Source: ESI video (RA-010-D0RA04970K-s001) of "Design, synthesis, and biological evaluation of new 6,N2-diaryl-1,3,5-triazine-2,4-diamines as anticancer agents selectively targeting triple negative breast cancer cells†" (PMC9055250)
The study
The authors make 21 triazine compounds and test what they do to the growth of three human breast cancer cell lines and a non-cancerous breast epithelial line, using MTT assays, fluorescence microscopy and live imaging.

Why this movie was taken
To follow treated cells in real time. It shows a single field of cultured MDA-MB231 cells (human triple negative breast cancer line) in a Petri dish, given 10 µM of compound 18. Two dyes were added to the medium: acridine orange (green), which binds the DNA of live and dead cells, and propidium iodide (red), which binds the DNA of dead cells only. Inverted fluorescence microscope; one picture every 10 min for 4 h, joined into a video. The file has far more frames than that schedule would give, so images are probably repeated or blended. No clock or scale bar is visible in the first and last frames; magnification is not stated. Small red arrows in some frames are drawn on afterwards and are not part of the sample. The black side bars are empty. No untreated control is shown in the first and last frames.

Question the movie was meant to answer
Do the colour and shape of the cells change during treatment and, if so, how, when and in which cells?

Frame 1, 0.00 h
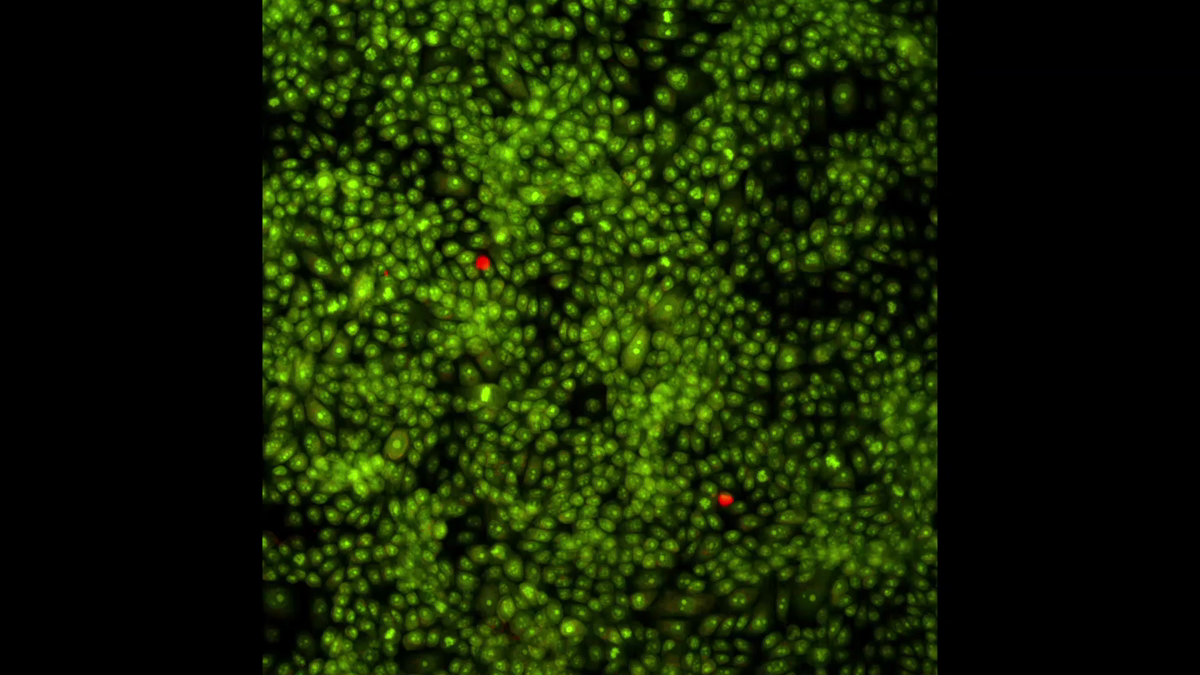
These triple negative breast cancer cells form a crowded, nearly confluent sheet, piled up in places and broken by a few gaps, and almost all still keep propidium iodide out. That exclusion depends on an intact plasma membrane, which the dye cannot cross, whereas acridine orange enters living cells and binds DNA and also RNA. It therefore shows oval nuclei with one or more bright nucleoli, where ribosomal RNA is made, and a fainter cytoplasm, probably stained through its RNA. Scattered larger cells with big nuclei and prominent nucleoli are probably polyploid, common in such tumour lines.

The population appears to be cycling: some cells hold bright, compact chromatin in rosettes or a bar, most likely condensed mitotic chromosomes, though early apoptotic condensation can look similar in one still. Only two conspicuous cells, rounded and compact, are loaded with propidium iodide, so their membranes have already failed. Faint specks elsewhere could be debris or acridine orange concentrated in acidic lysosomes, which shifts its emission toward propidium iodide's.

The experiment asks whether compound 18 makes more cells shrink, condense their chromatin or lose membrane integrity. Two early deaths cannot be attributed to it, since crowded cultures normally contain some dead cells.

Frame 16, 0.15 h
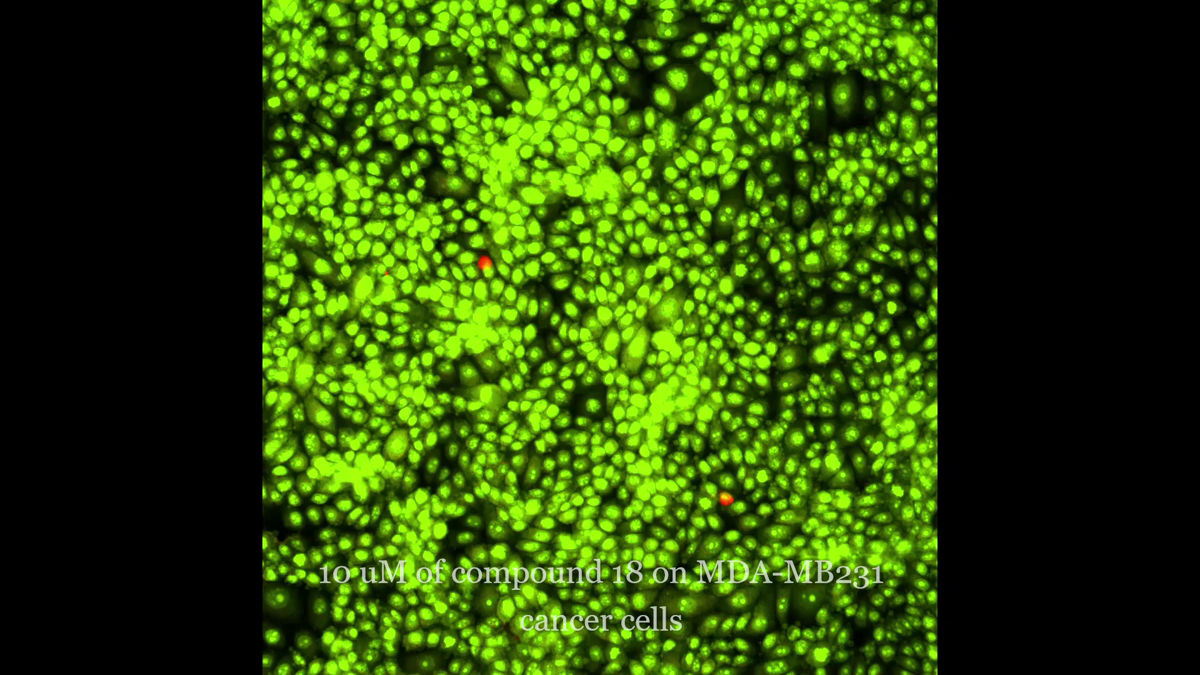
The cells begin to bleb: small round buds of cytoplasm, absent from the smooth outlines of the first picture, now stud the margins of many of them, in the sheet and around the gaps. Blebs form where the membrane comes away from the cortex, so this is an early sign of stress, while both main dyes still report intact cells. Acridine orange also rises abruptly right after the first picture, about 2.3-fold across nearly all cells, then holds steady. The rise spares the propidium iodide signal, so it does not report membrane failure; dye loading, a changed exposure or a display setting could each produce it. The added brightness makes faint buds easier to see, but they remain absent when the first picture is brightened to match.

The same two cells remain the only conspicuous ones holding propidium iodide, so no further deaths are evident. Many nuclei are now saturated, hiding nucleoli and chromatin texture, including in the cell with the bar of condensed chromatin, so apparently larger nuclei are not evidence of swelling. Compound 18, the dyes or light could have provoked the blebbing; without an untreated control it cannot be assigned.

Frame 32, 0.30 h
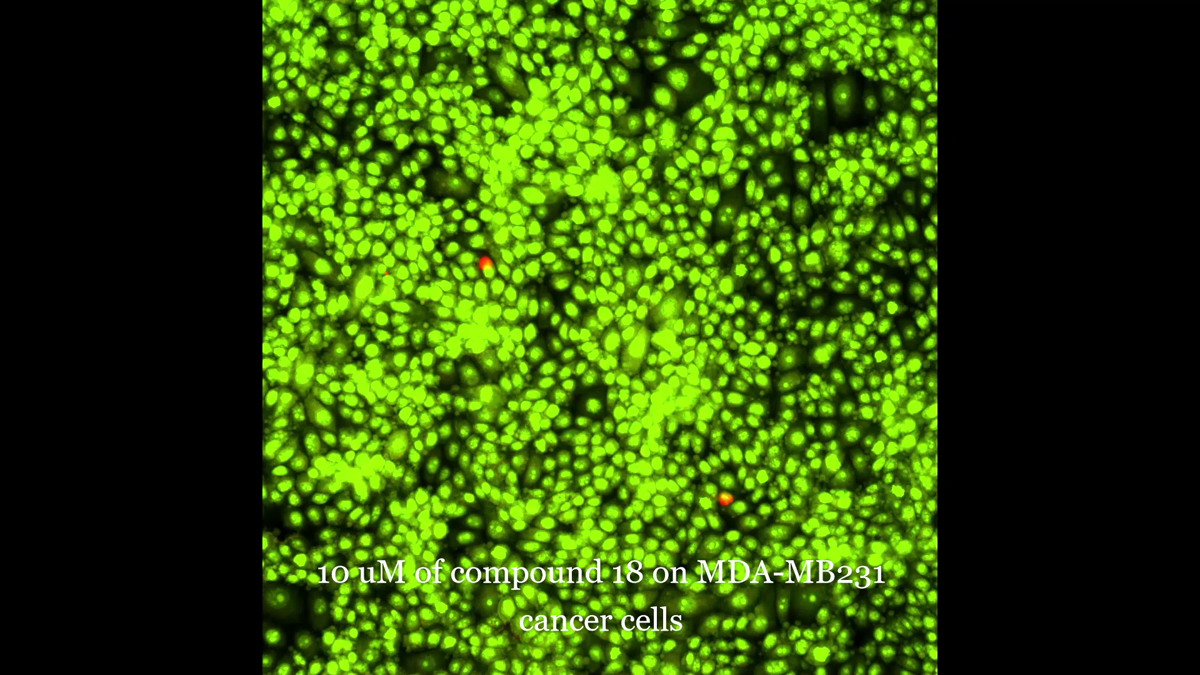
The cells keep blebbing but hold their membranes closed. Round buds persist along many margins and some have enlarged, while no new nucleus takes up propidium iodide and nuclei keep their places. Blebbing with dye still excluded fits early, possibly reversible injury. In other triple negative breast cancer lines a toxic drug provokes blebbing within 5 to 30 minutes together with cell swelling, as part of oncosis (PMC11322923), so the speed is plausible for a chemical injury, though light acting on dye-loaded cells could do the same.

In the already dead cell nearer the centre, acridine orange overlaps the lower edge of the propidium iodide more clearly. The two dyes probably share its exposed nucleic acid, or a living neighbour overlaps it slightly; either way it is not a new death. The other dead cell is essentially unchanged. Acridine orange creeps up a little in two small steps, which fits loading nearing completion but equally small display changes.

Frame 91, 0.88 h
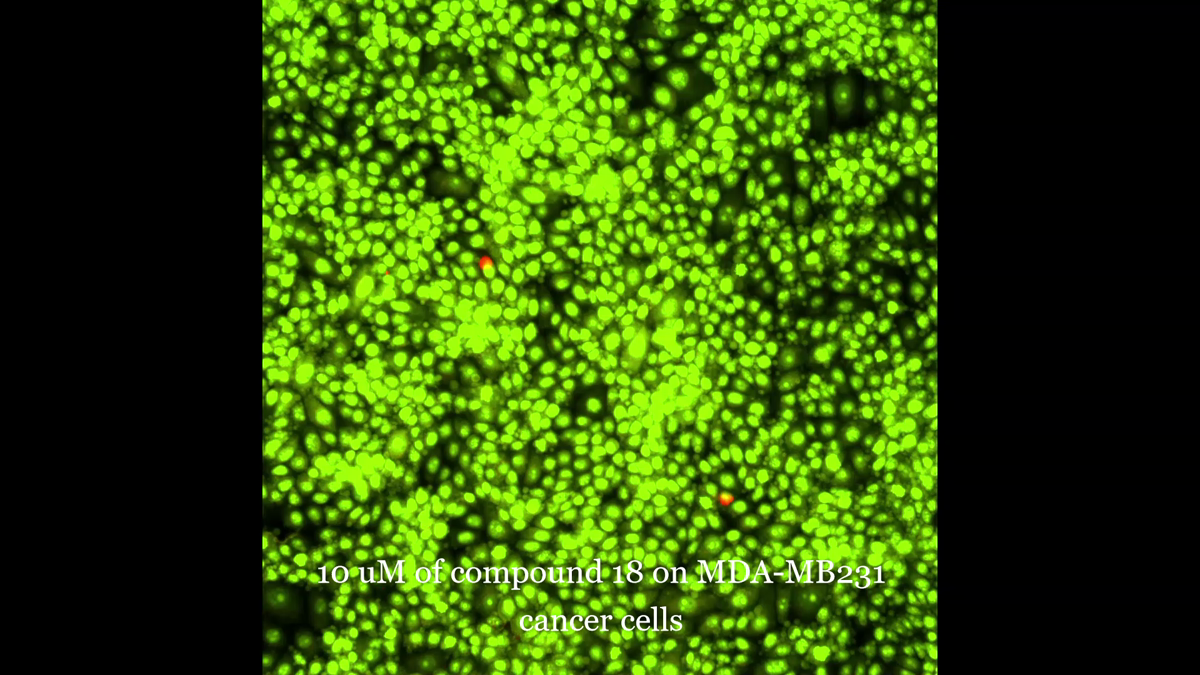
The sheet keeps its propidium iodide barrier through the first hour, but its cells are not well. Blebs persist and some grow into larger round buds that still carry acridine orange, and nuclei scarcely move: their typical displacement is about a tenth of a nuclear diameter or less. This line is normally motile, so near-immobility suggests crowding or suppressed activity; the blebs suggest that the cortex or volume control is disturbed.

In the lower-left gap a large, spread cell loses acridine orange with no propidium iodide entering. Its nucleus has faded by more than a third at 0.88 h, and its neighbours dim less, while the packed sheet stays bright. The loss is local, so uniform bleaching or a display change explains it poorly; reduced dye retention by an injured cell is likelier.

Elsewhere some nuclei look rounder with less distinct nucleoli, and several large, probably polyploid cells show less of their broad, pale body. Saturation limits that reading. Blebbing occurs in both apoptosis and oncosis, and with no nuclear fragmentation or clear condensation here the pathway is open.

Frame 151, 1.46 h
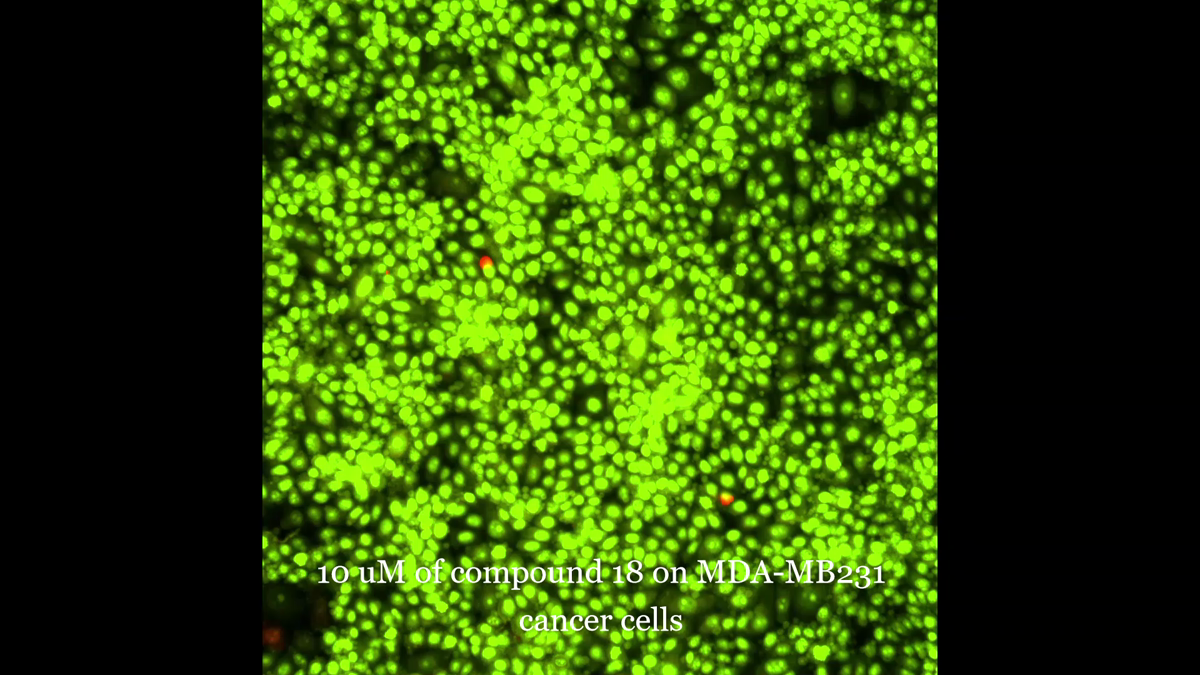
The first new membrane failure appears in the large cells of the lower-left gap, after they have already lost most of their acridine orange. The cell at the edge drops to about a quarter of its early acridine orange by 0.9 h, then admits propidium iodide in steps near 1.18 and 1.33 h. Its neighbour and an elongated cell lose over half their acridine orange by about 1.2 h, and the elongated one shows only a trace of propidium iodide by 1.4 h. Propidium iodide can quench acridine orange where both bind (PMC13326011), but here acridine orange falls first, so that cannot explain its start. Loss of retention by an injured cell, followed by an open membrane, fits the order better.

The large pale cell in the upper-left gap also dims, and cells near it begin to lose acridine orange without clear propidium iodide. Most smaller cells remain bright, keep propidium iodide out and still carry blebs, some now swollen into larger round buds. Compound 18, dye or light toxicity, or greater exposure of sparse cells could be responsible.

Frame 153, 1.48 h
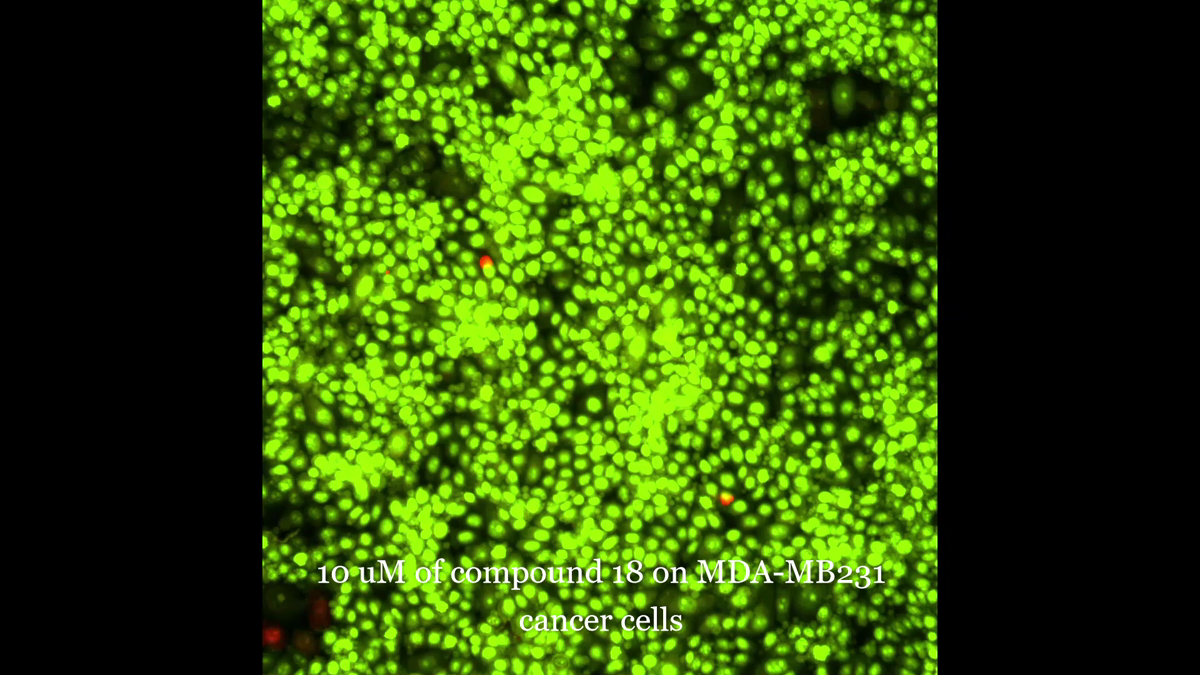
The suspected membrane leak in the lower-left gap is strengthening and involves more than one cell. Propidium iodide nearly doubles in the patch at the edge, rises in its neighbour, and marks a third, elongated cell between them, as expected if failing membranes let dye reach nucleic acid. Very faint long-wavelength signal also flanks the large pale cell in the upper-right gap, too weak to call death. The patches are blocky, probably from compression, so they do not outline nuclei reliably. With ten minutes between pictures, this quick change gives no true entry rate.

Beside the upper-left gap, a group of smaller cells loses acridine orange, making nucleoli visible again, yet gains no clear propidium iodide. Dimming is therefore not confined to large cells, and dye displacement explains it poorly here too. It is local, since most of the sheet stays bright, which favours reduced dye retention in injured cells over general bleaching or a display change. Compound 18 has no visible population-wide lethal effect yet.

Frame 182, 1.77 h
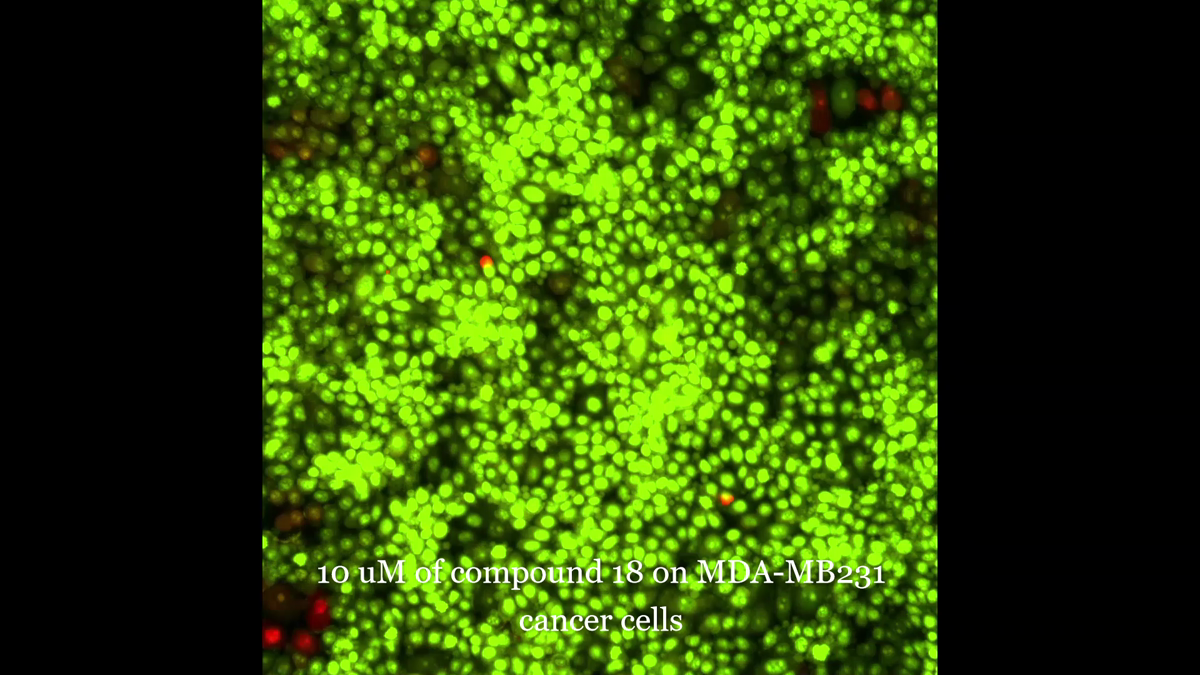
Injured cells now swell as their membranes begin to fail, at several separate places, mostly in sparse areas. Beside the upper-left gap and around the top-centre gap, cells that had been angular or studded with blebs turn into smooth, rounded, pale bodies around their nuclei while acridine orange drops. The cells flanking the large pale cell in the upper-right gap now hold propidium iodide, the lower-left group fills further, and weaker signal appears beside the upper-left gap and near the centre. Still fewer than one nucleus in fifty stands out with the dye.

Beside the upper-left gap, acridine orange faded first and some of the same cells then gained propidium iodide, so dimming looks like an early step toward leakage. Fading also unmasks nucleoli and a rosette of clumped chromatin, so this texture need not be new condensation. Blebbing followed by swelling and dye entry, with whole nuclei, resembles oncosis more than apoptosis, in which cells shrink. Sparse cells may be more exposed to compound 18, dyes or light.

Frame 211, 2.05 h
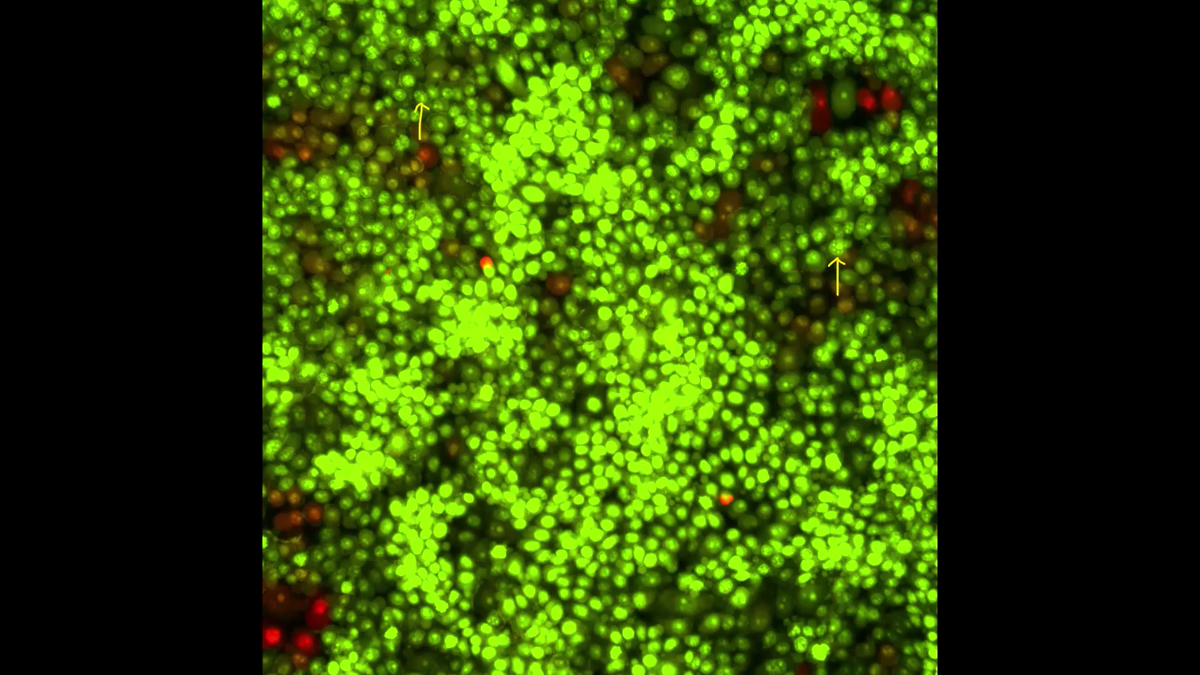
Membrane failure is now progressing in cells that had already swollen and dimmed. Around the top-centre gap, rounded pale cell bodies enlarge and take up propidium iodide through both nucleus and cytoplasm; cells at the right edge and alone near the centre, faint before, also hold clearly more, and weaker signal reaches new neighbours in the thinned area on the right. About 6% of nuclei now stand out with the dye, up from under 2%. Most of this gain comes in one step near 1.9 h, as expected from ten-minute sampling, so true entry could be slower.

Smaller cells in the upper-left band and lower-left group also take up dye, so fragility is not confined to large cells. Acridine orange fades widely around them, unmasking nucleoli, and again comes before leakage in many of them. The piled clumps stay bright and show no propidium iodide, although saturation could hide early acridine orange loss there. Nuclei remain whole, so swelling and leakage fit oncosis better than apoptosis; speckled nuclei, including one near the right-hand drawn arrow, remain ambiguous, and compound 18's role is unresolved.

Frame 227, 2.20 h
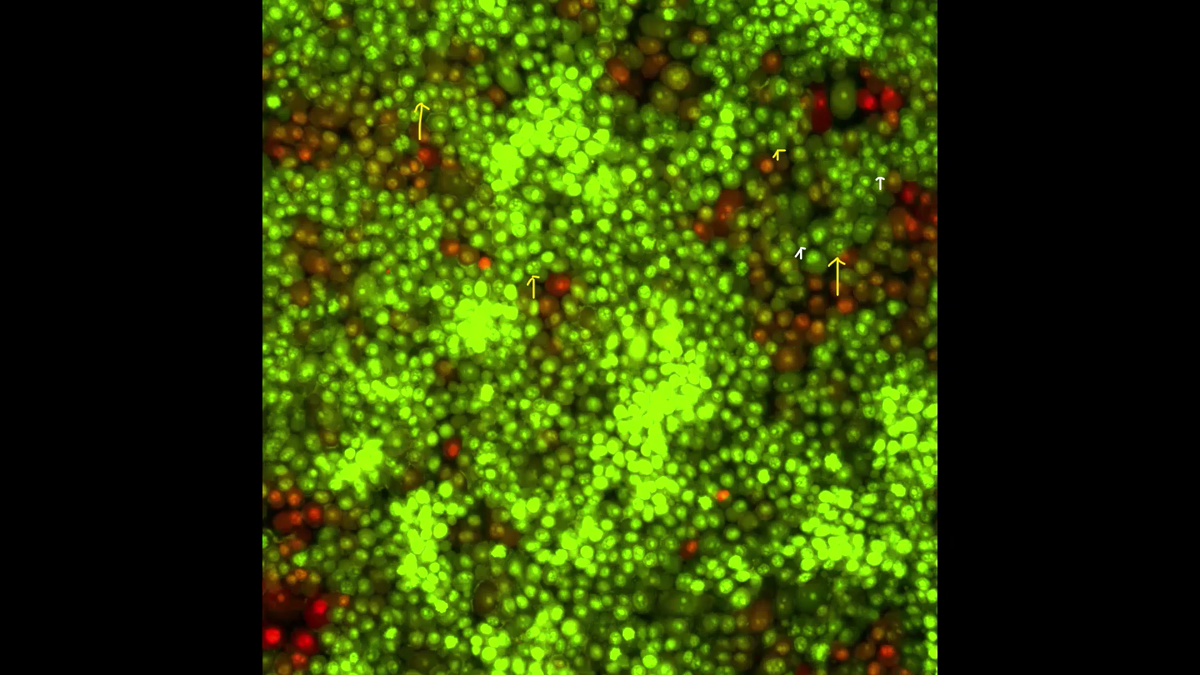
Membrane failure is now spreading outward from its earlier foci as well as appearing at new sites; nuclei standing out with propidium iodide roughly double, to about 14%. In the thinned area on the right, scattered faint cells have become a nearly continuous group, and cells below the lone leaking cell near the centre follow it. New or much stronger signal also appears in the lower right and in single cells among bright neighbours. The gains come mainly in two steps, near 2.06 and 2.20 h, as expected from ten-minute sampling. Shared local exposure to compound 18, dyes or light could produce this clustering, as could injury passing between neighbours.

Acridine orange fades across much of the sheet, and the piled clumps are losing brightness from their margins, so they are no longer spared. As cells fade, their blebs give way to smooth, swollen bodies, the larger ones filled with propidium iodide. More nuclei show several bright clumps, including one by the new central arrow, while still largely excluding the dye; fading could simply unmask nucleoli or existing chromatin. Swelling without nuclear breakup supports an oncosis-like death.

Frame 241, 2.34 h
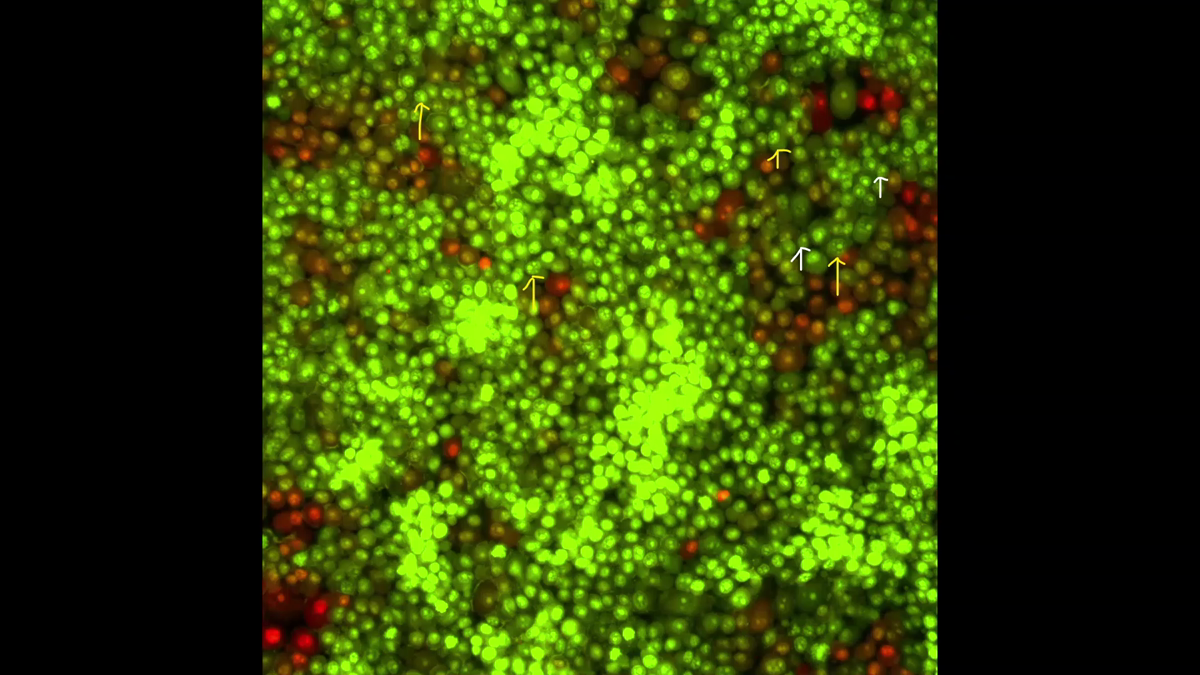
The cells show no new change over these eight minutes: no further cell admits propidium iodide, acridine orange fades no further, and nuclei keep their positions and texture. Only the drawn arrows lengthen. Because the interval is shorter than the ten minutes between pictures, the same image is probably being held, so this does not show that membrane failure has paused.

The thinned area on the right does show how unevenly neighbouring cells are affected. Some nuclei exclude propidium iodide and keep acridine orange, with bright nucleoli or clumped chromatin; others carry both dyes, and a few hold mainly propidium iodide. These could be successive stages of one process, with propidium iodide gradually replacing acridine orange as the membrane fails, but a single moment cannot prove that order. The speckled cells near the arrows have neither broken up nor begun leaking, so whether their chromatin is apoptotic remains open.

